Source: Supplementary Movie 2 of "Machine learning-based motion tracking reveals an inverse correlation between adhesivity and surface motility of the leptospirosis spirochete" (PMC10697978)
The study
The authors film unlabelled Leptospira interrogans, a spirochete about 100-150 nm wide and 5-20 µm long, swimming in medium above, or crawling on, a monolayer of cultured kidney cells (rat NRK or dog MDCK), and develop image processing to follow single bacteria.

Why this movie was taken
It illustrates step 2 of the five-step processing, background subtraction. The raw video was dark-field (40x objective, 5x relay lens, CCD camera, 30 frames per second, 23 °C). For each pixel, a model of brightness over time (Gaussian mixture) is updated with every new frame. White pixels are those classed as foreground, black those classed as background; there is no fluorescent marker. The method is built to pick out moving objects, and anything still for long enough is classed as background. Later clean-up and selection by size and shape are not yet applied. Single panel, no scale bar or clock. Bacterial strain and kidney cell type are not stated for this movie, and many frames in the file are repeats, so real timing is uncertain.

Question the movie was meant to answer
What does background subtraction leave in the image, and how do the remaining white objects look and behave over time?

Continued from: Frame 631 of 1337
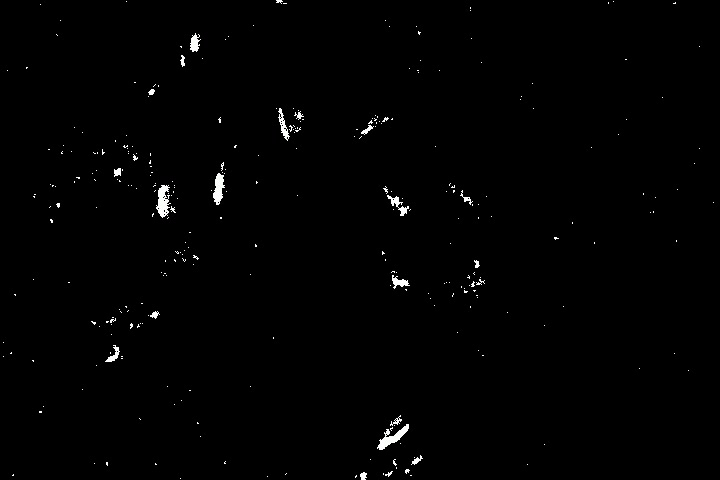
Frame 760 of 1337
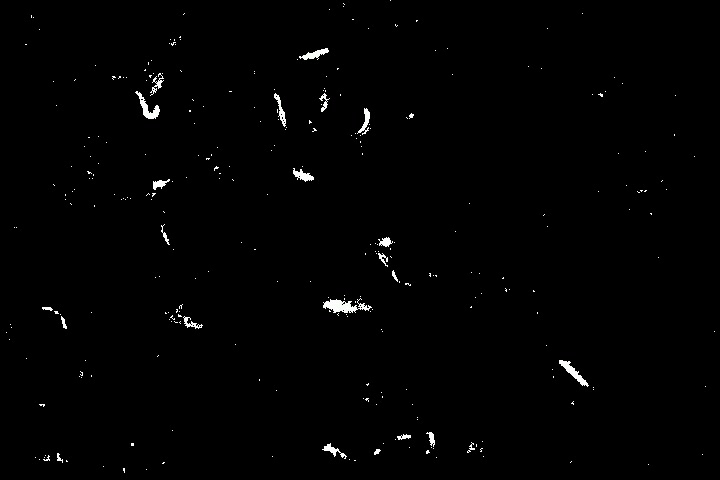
Leptospires here show reversal, slow creep and strong flexing side by side. The upright cell near the top climbs more than a body length along its axis by frame 653, then stalls. A second rod from the upper left reaches its upper end by 717, forming an L. By 760 that rod has cleared, and the upright cell has backed down almost as far with its tilt unchanged. Switched flagellar rotation probably drives this; contact might have prompted it, but timing alone cannot show that.

At upper left, a cell that had been resting slides about half a length off its spot around frame 724, curls into a near-ring by 739 and opens to a hook by 760 with little further travel. It stays thin and sharp in the unprocessed recording, so the curl is real flexing, as a flexible, partly held body might show.

The left-centre rod creeps down another length. The cell beside it turns from upright past flat by 717 with both ends shifting, so it is not pinned at one end.

The far-edge traveller stops near the lower edge and breaks up, probably stilling or leaving focus. A newcomer enters there by 695, covering about three lengths up and inward, flattening as it slows.

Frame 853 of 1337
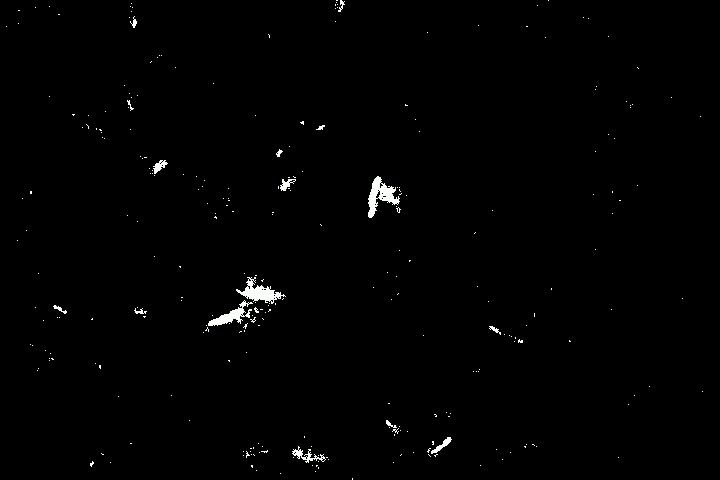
Two leptospires overlap after approaching from opposite sides. The flat central cell creeps steadily along its axis for about two body lengths, with a speckled surround that is diffuse added scatter. The lower-left cell edges toward it, slips back slightly by frame 807, then advances again, tilting until their outlines touch at 853. In the unprocessed recording the lower-left cell is sharp and the other blurred, so crossing at different depths is likelier than contact.

Right of centre, the leptospire that parked after its long downward run sets off again. It turns upright within a broad mass and separates by 822 from a blurrier second cell beside it. Both climb, the left one by about a length, before the right one turns ragged. Its long pause therefore did not end its motility.

The upright cell near the top reverses again, sliding down until 775 and then shooting up more than a length by 791 with little change in tilt. That again fits switched flagellar rotation.

The lower-right newcomer covers about one and a half lengths by 791, then slows, flattens and thins, as if it were attaching. The upper-left hook flips its curve by 775 without travelling, then its outline fades although the cell is still in view in the unprocessed recording: flexure of a partly held body, or body roll, could cause the flip.

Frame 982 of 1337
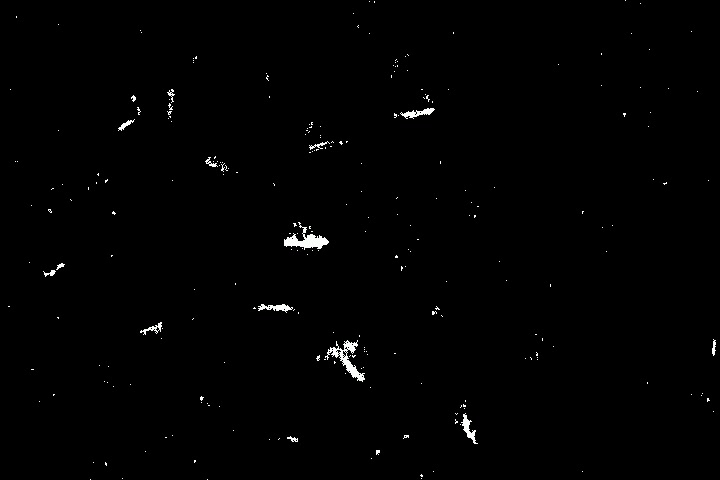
The paired leptospires at left of centre come apart again, so meeting did not lock them together. Their outlines fuse by frame 875, flatten into one line and separate end to end by 917. The sharper cell enters from the left and leaves on the right while the blurrier one leaves on the left, so they probably slid past each other at different depths and neither reversed. Both dim around 939, probably pausing, then creep farther apart.

The cell I thought was attaching at right instead swims off, so any attachment was temporary. It runs up and inward along its axis for over five body lengths, slowing around 917–939, then speeding up as it flattens. That fits sustained flagellar propulsion, with brief drag or a bout of surface contact.

The upright cell right of centre climbs over two lengths while tilting nearly flat, and stalls at the end. Its ragged neighbour, blurred throughout this climb, has gone by 896, probably further out of focus.

Near the lower edge, a curved rod moves up, folds into a compact clump by 961, then unfolds upright and moves back down nearly a body length by 982. The unprocessed recording shows an S-shaped bend first, so folding explains the clump better than tipping end-on.

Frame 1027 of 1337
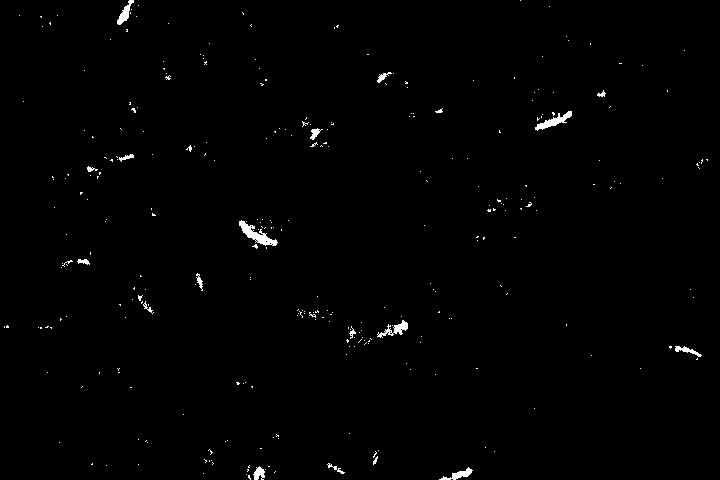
Leptospires part again after crowding, and one swimmer loses speed. In the cluster below the centre, one body leaves as a speckled arm after frame 989, sharpens into a rod and travels up and to the right by about a body length. The other swings from diagonal to upright by 997 with little travel, then fades, as a partly held cell would if it stopped moving or left focus. The ragged mass therefore probably held two overlapping cells.

The thick central rod, probably the long-distance swimmer, advances about one length leftward. It slows steadily from 997 as it bows and its front tilts upward, consistent with a gyrating leading end meeting surface drag.

The cell that had stalled near the top fades in place by 1012, supporting stilling. The lower-edge rod turns through upright to nearly flat as it reaches the field edge, a curved course. Newcomers appear at the right by 1019 and 1027, entering the field or the focal plane.

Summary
Leptospires drive themselves by rolling a flexible helical body with two enclosed, end-anchored flagella; in other work, adhesins that bind and release let them crawl on surfaces. Only changing scatter registers here, so the movie shows mainly active cells while the monolayer is almost entirely absent. After early specks cleared (by frame 28), some rods travelled along their axes while others turned in place. Cells reversed without a U-turn near 142–151, 280–289, 321–342, 388–400 and 760–791. A central cell stalled around 202–214, curled into a U by 226, then swam away. Resting cells resumed moving (157–163, 220–235, 262–268, 301–310 and about 775). Crowded cells overlapped and separated (307–349, 424–440), and two climbers left after 502. Long runs covered about seven body lengths (502–631) and five (853–982), the latter slowing by 1027. Differing headings argue against shared flow. Swimming and crawling were not separated by the outlines; travellers that stay as sharp as resting cells in the unprocessed recording are probably crawling, and blurred ones probably float at other depths. Uncertain timing rules out true speeds.

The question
Compared with the unprocessed recording of the same field, the movie answers this well for moving cells. Subtraction leaves slender rods, mostly motile leptospires, that travel, reverse or bend (169, 226, 307). It also leaves specks, heaviest in frame 1; speckled clouds and ragged masses, which are added, diffuse scatter from out-of-focus bodies (124–136, 433–457); and false rods where a long-resting cell has just left, which are darker than before and hold no bacterium (235–270, 310–349). Those made one cell look like an end-to-end pair. Cells that stop thin, break up and vanish while still sharp in the recording: one stayed in view but almost unmarked from about 100 to 300. The outlines therefore report recent change, not presence, and cannot by themselves count bacteria.

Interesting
First, reversals keep the body's tilt, and the retreat outpaced the approach at 289. Switched flagellar rotation probably causes this, and contact might prompt it; in other work, reversal became more frequent when one cell end entered a gel (PMC7434897). I am confident of the reversals, less so of the cause. Resolving end shapes at higher magnification, with flagellar mutants as comparisons, would test it.

Second, bodies bend sharply while in focus: the U at 226, the far-left horseshoe (321–349, straight and leaving by 366), and the hook at 739–760. This suggests flagella working against temporary, partial attachment or obstruction. Confidence in the bending is high and in the attachment moderate. Adhesin mutants, with three-dimensional or surface-selective imaging, would test it.

Third, encounters rarely trap cells. One body was deflected beside a resting cell at 157–169, and a newcomer curved through the central group at 379–400. Another pair, one sharp and one blurred, passed through each other's outlines at 853–917, probably at different depths. Confidence in true contact is low for most; two-colour labelled strains imaged in three dimensions would settle it.

